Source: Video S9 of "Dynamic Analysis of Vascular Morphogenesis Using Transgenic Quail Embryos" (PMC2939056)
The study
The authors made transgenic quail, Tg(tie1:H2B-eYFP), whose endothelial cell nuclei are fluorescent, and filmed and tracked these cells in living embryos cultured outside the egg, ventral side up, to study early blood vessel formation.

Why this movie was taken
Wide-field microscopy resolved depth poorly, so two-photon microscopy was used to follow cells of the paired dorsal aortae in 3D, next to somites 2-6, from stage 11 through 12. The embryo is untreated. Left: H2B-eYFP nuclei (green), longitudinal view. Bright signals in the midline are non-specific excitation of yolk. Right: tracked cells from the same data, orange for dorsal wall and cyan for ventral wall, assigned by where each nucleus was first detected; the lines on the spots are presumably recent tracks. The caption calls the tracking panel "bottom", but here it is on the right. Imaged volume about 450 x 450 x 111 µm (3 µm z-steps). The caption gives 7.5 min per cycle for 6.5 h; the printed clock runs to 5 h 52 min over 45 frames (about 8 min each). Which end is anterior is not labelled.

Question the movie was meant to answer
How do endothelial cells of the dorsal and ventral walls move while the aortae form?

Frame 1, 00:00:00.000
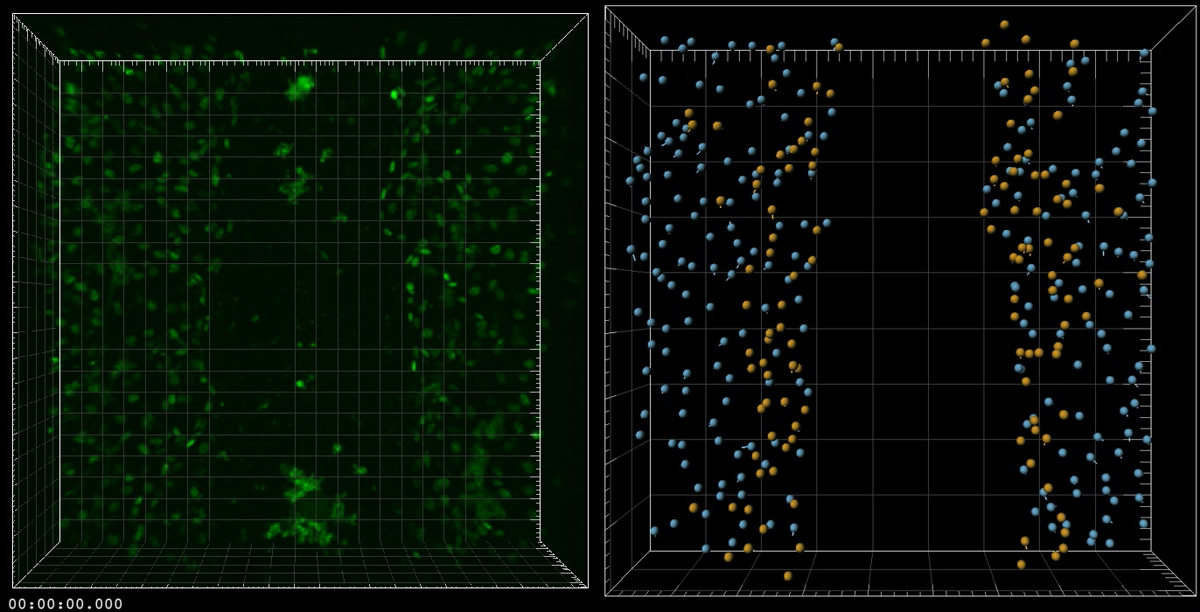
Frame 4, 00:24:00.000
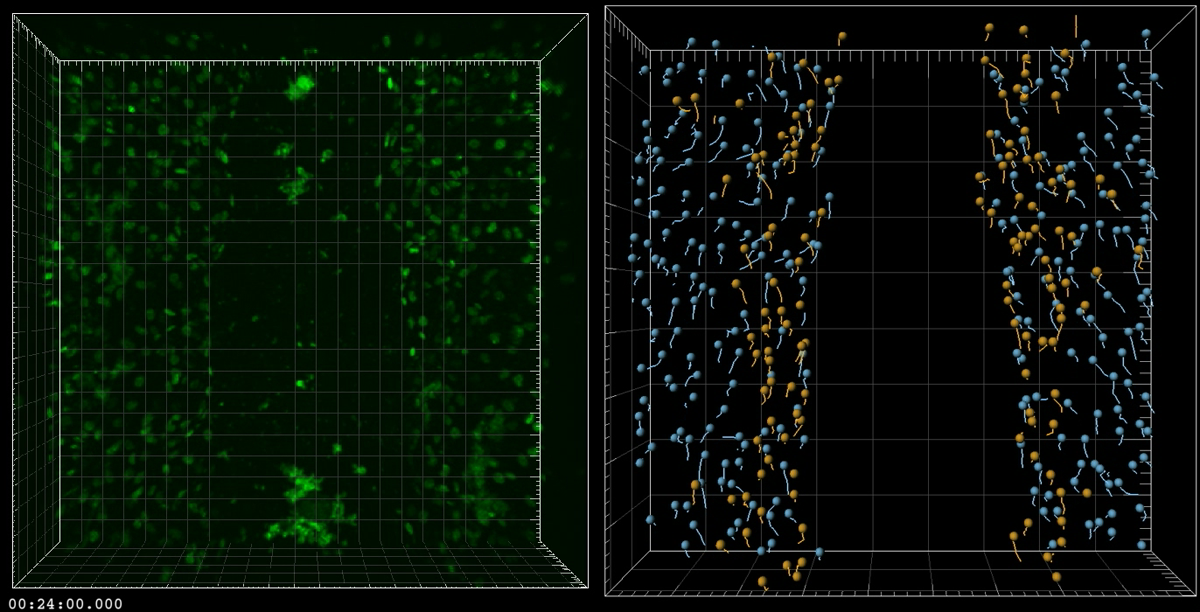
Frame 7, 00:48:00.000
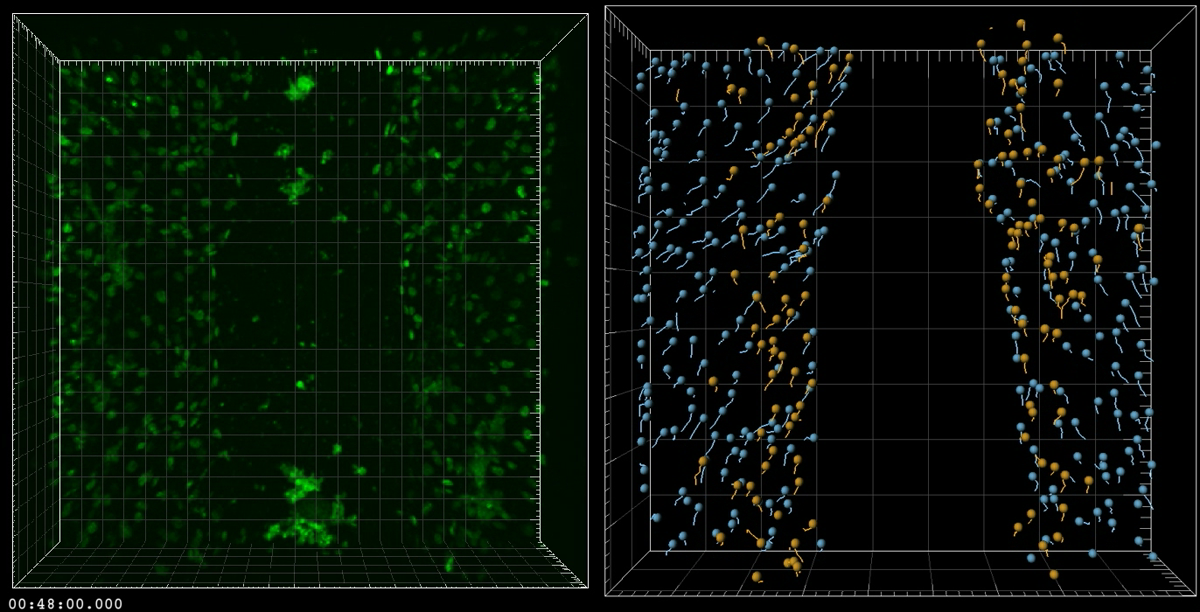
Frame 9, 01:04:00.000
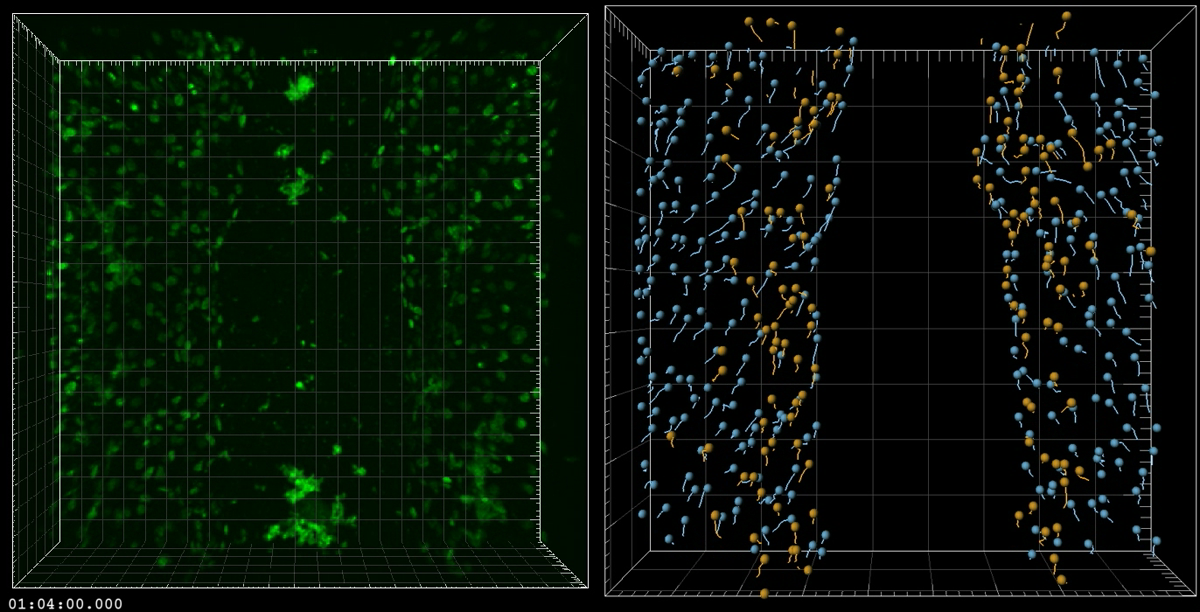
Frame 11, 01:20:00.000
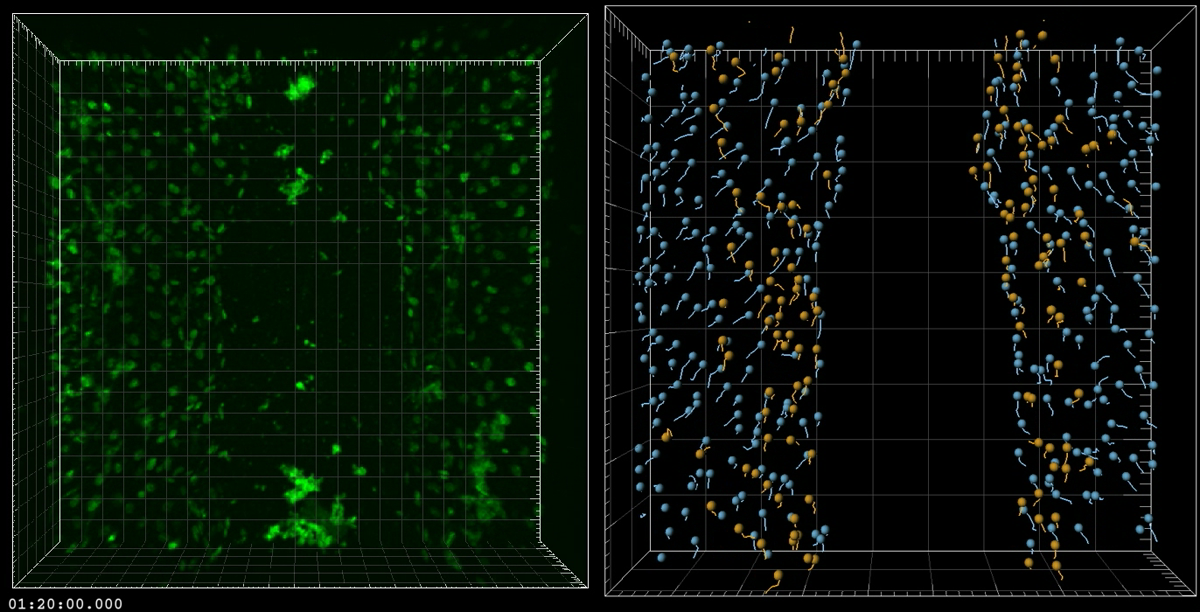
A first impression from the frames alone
The medial edge changes from mixed or dorsal-labelled cells to mostly ventral-origin cells, while the dorsal population lies set back. Seen: early on, dorsal-wall cells occupy much of the outermost medial edge, including the bulge of the right-hand aorta. In the last frames ventral-labelled cells form nearly all of that edge and most dorsal-labelled cells lie lateral to it. Labels are fixed at first detection, so this is a change in cell origin at the border, not relabelling of the same cells. Inference: ventral cells advance past or beneath the dorsal margin and probably supply the medial wall, as expected if cells circulate around the tube. The notes describe files and border-following but not this turnover. Projection could also produce it if only the ventral sheet bulges medially.

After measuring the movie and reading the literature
Ventral cells take over the aorta's inner edge
In one quail embryo, the midline-facing edge of both early aortae changes from a mix of cells labelled dorsal and ventral to mostly ventral-labelled cells, while the lower sheet slides inward, as the authors' own figure and text already describe.

The early dorsal aorta forms from two sheets of endothelial cells, one above and one below the future lumen. In this movie each cell keeps the colour of the wall where it was first detected, so colour at the midline-facing edge reports where edge cells were first seen.

The first reader's observation holds in both vessels of the one embryo filmed. In a narrow edge strip, dorsal-labelled spots fall from 18 of 32 to 2 of 30 on the right and from 15 of 27 to 7 of 33 on the left. Dorsal cells come to lie further from the edge on both sides. Shuffling the labels gives a smaller fall on average, with the observed value just outside the range, and a generous perspective correction weakens but does not remove it. The right vessel carries the stronger evidence in this view.

The likely cause is a difference in movement between the sheets. Of linked tracks of at least ten frames, 463 of 475 ventral ones went toward the midline, against 135 of 212 dorsal ones. Both sheets run along the vessel at similar speed. The transverse companion movie shows ventral-labelled cells near the floor at first and up the medial wall later. The change is therefore not only a ventral sheet bulging at its own depth.

The upward turn of individual cells is weaker in my hands. On the right 22 near-medial ventral fragments rise and 5 fall, but on the left the split is 11 to 9, and only 2 of 16 that end high begin near the floor. My links break often, so this neither proves nor excludes climbing. Some cells may instead be first detected within the medial wall and labelled ventral by rule. Cells leaving at the narrow end also alter the edge. The force is untested, and circulation around the whole tube is not supported, because dorsal cells show no matching flow.

The biology is already in the source paper. Its text says ventral cells move medially, turn dorsally near the midline and intermix with dorsal cells, while dorsal cells lack that flow, and this rests on the authors' hand-checked tracks. Figure 5 shows it at three times and draws the medial wall partly in the ventral colour. What remains unplotted is the edge ratio over time, which follows from that account. A review describes an opposite replacement, with somite-derived roof cells displacing splanchnic cells to the floor. No other movie opened gives an independent repeat: S10 is the same dataset, and S7 and S8 carry no origin labels.

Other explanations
1. Projection only (ventral sheet bulges medially at ventral depth). Against: cyan spots up the medial wall in S10. About 5% as sole cause.
2. Label rule and new tracks: cells first detected in the medial wall may be called ventral. For: cyan spots rise from 212 to 318 while orange stays at 117; 63% (left, of 27) and 72% (right, of 32) of late edge ventral fragments begin already within 22 px of the edge, with median start frames 22 and 27; 11 of 26 (left) and 16 of 49 (right) new near-medial ventral fragments in S10 start more than 35 px up. Broken links in my tracking produce the same signs, so this is not excluded. About 15% as main cause.
3. Perspective: dorsal cells rise and look displaced. A 15 px correction leaves a fall. Minor contributor.
4. Dorsal cells leave at the narrow end: several early right-edge dorsal tracks end near the top still at the edge. A contributor there; does not explain mid-length. About 5% as main cause.
5. Whole-vessel drift: would move both colours alike; rejected.

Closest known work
Nearest: PMC2939056 itself (opened), same cells, same process, plotted in Fig. 5. Left as new: only the edge-composition time course in one embryo.
PMC7717972 (review, passages opened): somite-derived cells join the aortic roof and gradually displace splanchnic-derived cells to the floor. Same two-origin tube, opposite direction of replacement; no medial-edge measurement in the passages seen.
PMC5400512 (passages opened): lateral plate/extraembryonic angioblasts join the chick dorsal aorta; no edge turnover in the passages seen.
PMC7986287 (mouse; search abstract, and a keyword read that returned only references): pathways of cells forming the dorsal aortae; not checked further.
PMC10495111 (search abstract only, not opened): zebrafish somite-derived cells entering the aorta.

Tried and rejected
Rejected as full explanations: dilution by more cyan spots (shuffle; margin small), perspective, duplicate frames, common drift.
Went against or failed to support the reading: single-cell climbing from the floor; upward movement on the left at any linking setting tried; high ventral cells above 60 px on the right do not rise further (-0.3 to -0.4 +/- 0.35 px/frame); S8 right aorta shows no stronger medial flow in the ventral panel (0.11 against 0.17 px/frame), although the left does (0.44 against 0.11; panel order from the caption); uneven right-side ratio in S10.
Two dorsal-labelled cells low in the left medial wall in S10 frames 30-34 hint at crossing of the boundary that the paper denies, but they are too few and near the boundary. A vertical mixed-colour trail across the lumen in frame 26 of S10 is probably a tracking error.

